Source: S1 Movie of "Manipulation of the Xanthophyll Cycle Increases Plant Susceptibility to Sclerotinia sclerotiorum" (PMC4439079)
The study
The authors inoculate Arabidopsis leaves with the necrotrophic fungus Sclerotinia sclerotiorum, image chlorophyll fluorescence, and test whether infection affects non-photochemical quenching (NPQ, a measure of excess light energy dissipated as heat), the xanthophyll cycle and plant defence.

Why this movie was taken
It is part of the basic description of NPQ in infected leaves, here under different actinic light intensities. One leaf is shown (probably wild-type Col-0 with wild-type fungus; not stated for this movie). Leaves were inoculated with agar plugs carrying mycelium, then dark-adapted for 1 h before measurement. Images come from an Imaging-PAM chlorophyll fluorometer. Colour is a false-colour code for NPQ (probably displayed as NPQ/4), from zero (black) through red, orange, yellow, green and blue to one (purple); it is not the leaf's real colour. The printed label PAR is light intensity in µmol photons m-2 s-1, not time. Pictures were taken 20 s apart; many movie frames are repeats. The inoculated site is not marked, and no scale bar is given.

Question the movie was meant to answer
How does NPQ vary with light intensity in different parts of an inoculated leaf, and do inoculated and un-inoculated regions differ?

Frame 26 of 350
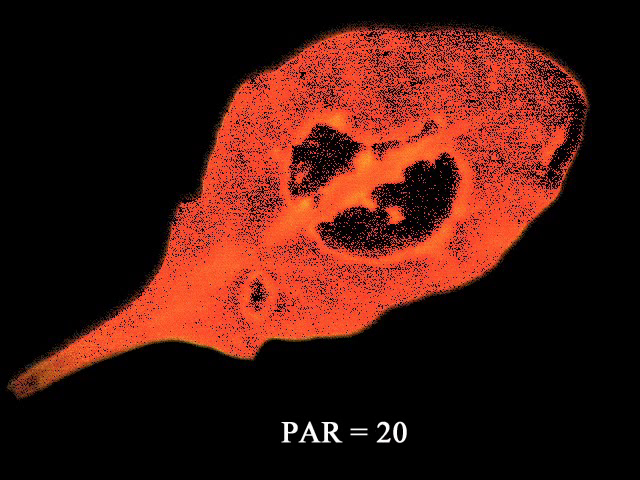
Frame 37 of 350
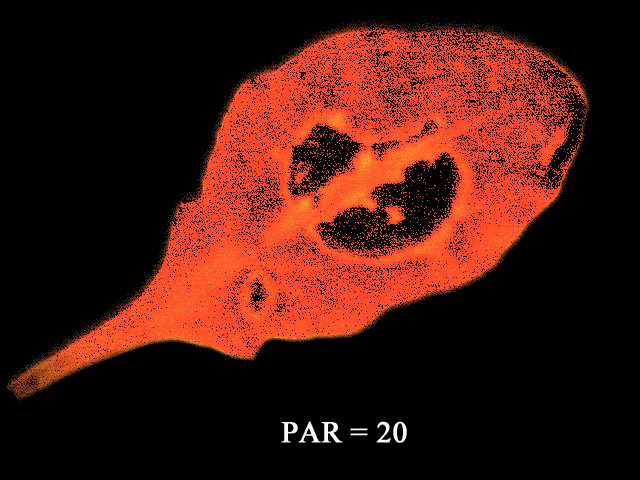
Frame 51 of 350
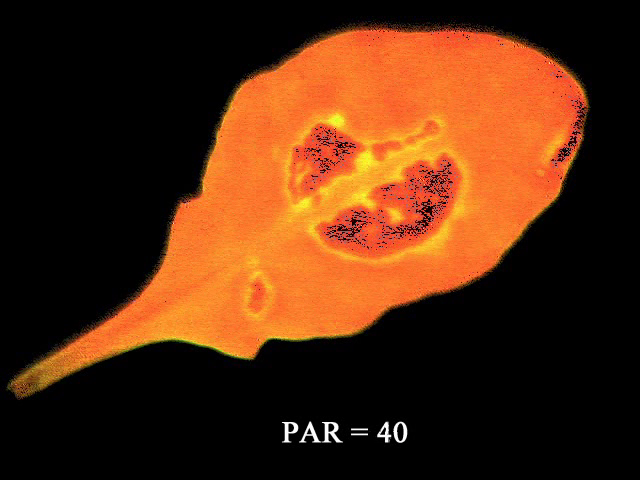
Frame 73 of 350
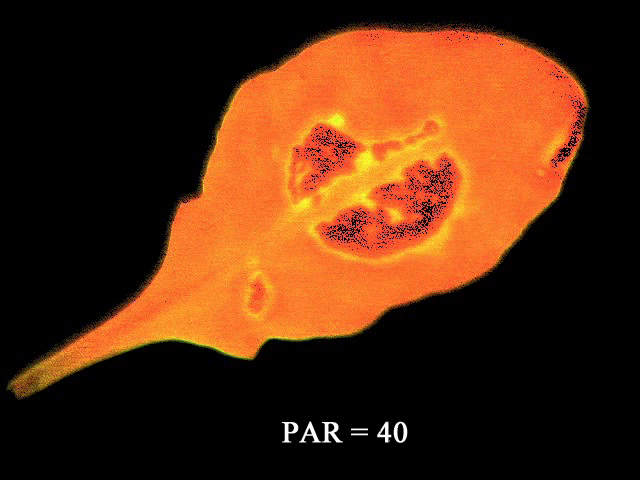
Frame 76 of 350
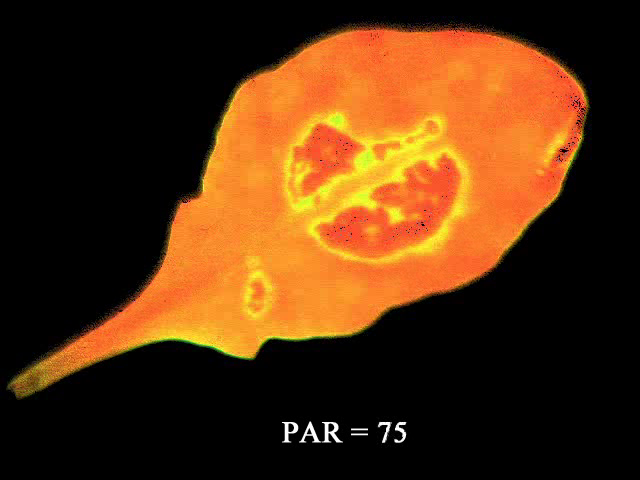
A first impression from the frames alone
The solid zero at dim light may hide negative NPQ (Fm' above the dark Fm). Seen: at PAR 20 the blade has salt-and-pepper zeros, as expected for a small positive value near the floor, but the lesion-like areas are almost solid zero. At PAR 40 they still hold many zeros while the blade has nearly none. A display that begins at zero cannot show values below zero. Established: when plastoquinone is reduced in darkness (state 2), or when quenching persists through darkness, dark Fm is depressed and dim light can raise Fm' above it. Inference: infected cells, with altered respiration or low oxygen under the plug, may enter the assay already quenched and un-quench in dim light. 'No NPQ' would then be the opposite of what it seems, and later NPQ there would be underestimated.

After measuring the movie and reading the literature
Black lesion cores need not mean negative NPQ
In dim light the lesion cores of one infected leaf look completely black on the heat-dissipation map and then brighten as light rises; late, weak quenching under the colour scale's small positive floor is enough to explain this, though the movie cannot rule out hidden negative values.

What cannot be tested comes first: whether NPQ in the black cores is negative needs raw Fm' and Fm at PAR 20, and none of the four movies holds them.

The black cores are real. In this one leaf, 3 of 3 large cores picked without using the PAR 20 frame are 92-99% zero at PAR 20 and 24-33% at PAR 40; distant blade is 26.4% and 0.1%. Their pixels have normal display brightness later, so they are not masked.

The proposed meaning assumes black starts at zero. It seems to start a little higher: the paper's colour bars are black up to NPQ of roughly 0.05-0.14 (my reading), and a rough calibration gives 0.10. Healthy blade is entirely black at PAR 0, although that frame could be zero by definition. A core at NPQ of about -0.05 to +0.1 would look as it does, so black gives no sign.

My first supporting test was circular and is withdrawn. The fair version compares lesion and blade pixels with the same hue at PAR 40: the lesion had more zeros at PAR 20 in 5 of 5 shared bins (74 vs 56% down to 4 vs 3%), and the gap is wider when matched at PAR 75. This goes against the idea that cores are just the low end of ordinary blade. Lesion tissue starts lower than its later value predicts. Delay explains this, but negative NPQ would too.

The delay recurs: in 2 of 2 other fungus movies most lesion pixels are below the blade median in the first lit points (60-83%), though black zeros are clear only in the 133-light leaf (10.4%, against 0.4% at 725). An un-inoculated margin spot in the main leaf is also mostly zero, so blackness is not specific to infection.

Biologically, the paper shows low Fv/Fm in 6-9 h cores and says NPQ falls there too. Weakly driven electron transport would acidify the lumen late in dim light; this mechanism is inferred and Fv/Fm of this leaf is not shown. Cores later exceed blade hue (0.301 vs 0.195), which fits poorly with heavy quenching already present in the dark. The one raw trace printed shows no first Fm' above dark Fm in 4 of 4 circles, but in other tissue and light.

A side result: the plotted Sclerotinia value at PAR 20, about 0.6, does not describe these cores.

I favour delayed, weak quenching (about 70%) over clipped negative NPQ (about 18%). The core pattern is already in the source paper (Fig 2A); the sign stays open.

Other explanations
A. Negative NPQ clipped by the display (dark Fm lowered by state 2 or sustained quenching): about 18%. For: values below zero cannot be displayed; the estimate spans zero; matched bins show excess zeros in lesion tissue (5 of 5); low Fv/Fm may also arise from lowered Fm; infected zones relax slowly. Against: not required; cores still reach higher hue than blade at PAR 1175, which fits poorly with heavy pre-existing quenching; in S8, 4 of 4 circles (2 infected) show the first Fm' at or just below dark Fm and NPQ/4 at 0, but that is one other leaf, high-NPQ tissue, 133 light.
B. Weak signal or low pixel yield: about 6%. Against: normal brightness at later steps; for: one S2 core is dimmer (V 0.87 vs 0.98), and lesion noise is greater than blade noise.
C. Edge, motion or compression effects: about 6%. Against: large fixed patches in interior, 3 of 3. For: an un-inoculated right-margin spot is also 95% and 88% zero at PAR 20 and 40, so the sign is not specific to infection.

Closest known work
Nearest opened: PMC4439079 (the source) reports low NPQ in lesion cores and prints the PAR 40 frame. What is left is only the count of zeros at PAR 20, the display floor, and the delay measured against matched blade; not negative NPQ. PMC6381734 (opened in passages): Botrytis cinerea on ice plant, low or poorly mobilised NPQ around inoculation sites; other host and fungus, no light curve. PMC6850073 (opened in passages): Arabidopsis ntrc, where high NPQ in low light biases state-transition estimates; same reference-Fm caution, no infection. PMC9792418 (abstract only): plastoquinone redox and state transitions in Chlamydomonas. Six title/abstract searches found no report of Fm' above dark Fm in a fungal lesion; absence there is weak evidence.

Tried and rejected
Predicting core zeros from blade PAR 40 hue (98.6 vs 98.2%): withdrawn, the core had been chosen by its zeros and the line was extrapolated. Same from PAR 75: failed (51 vs 98%). Matched-hue test: ran against simple continuity, so kept against the reading. Exact NPQ from hue: rejected, since S3's blade gives about twice the hue per plotted NPQ unit. Gaussian core value: only a rough range. PAR 0 as independent-pulse noise control: unproven. S3 core 29.5% zeros came from a hand-picked box; replaced by 10.4% for a mask chosen from late retention.

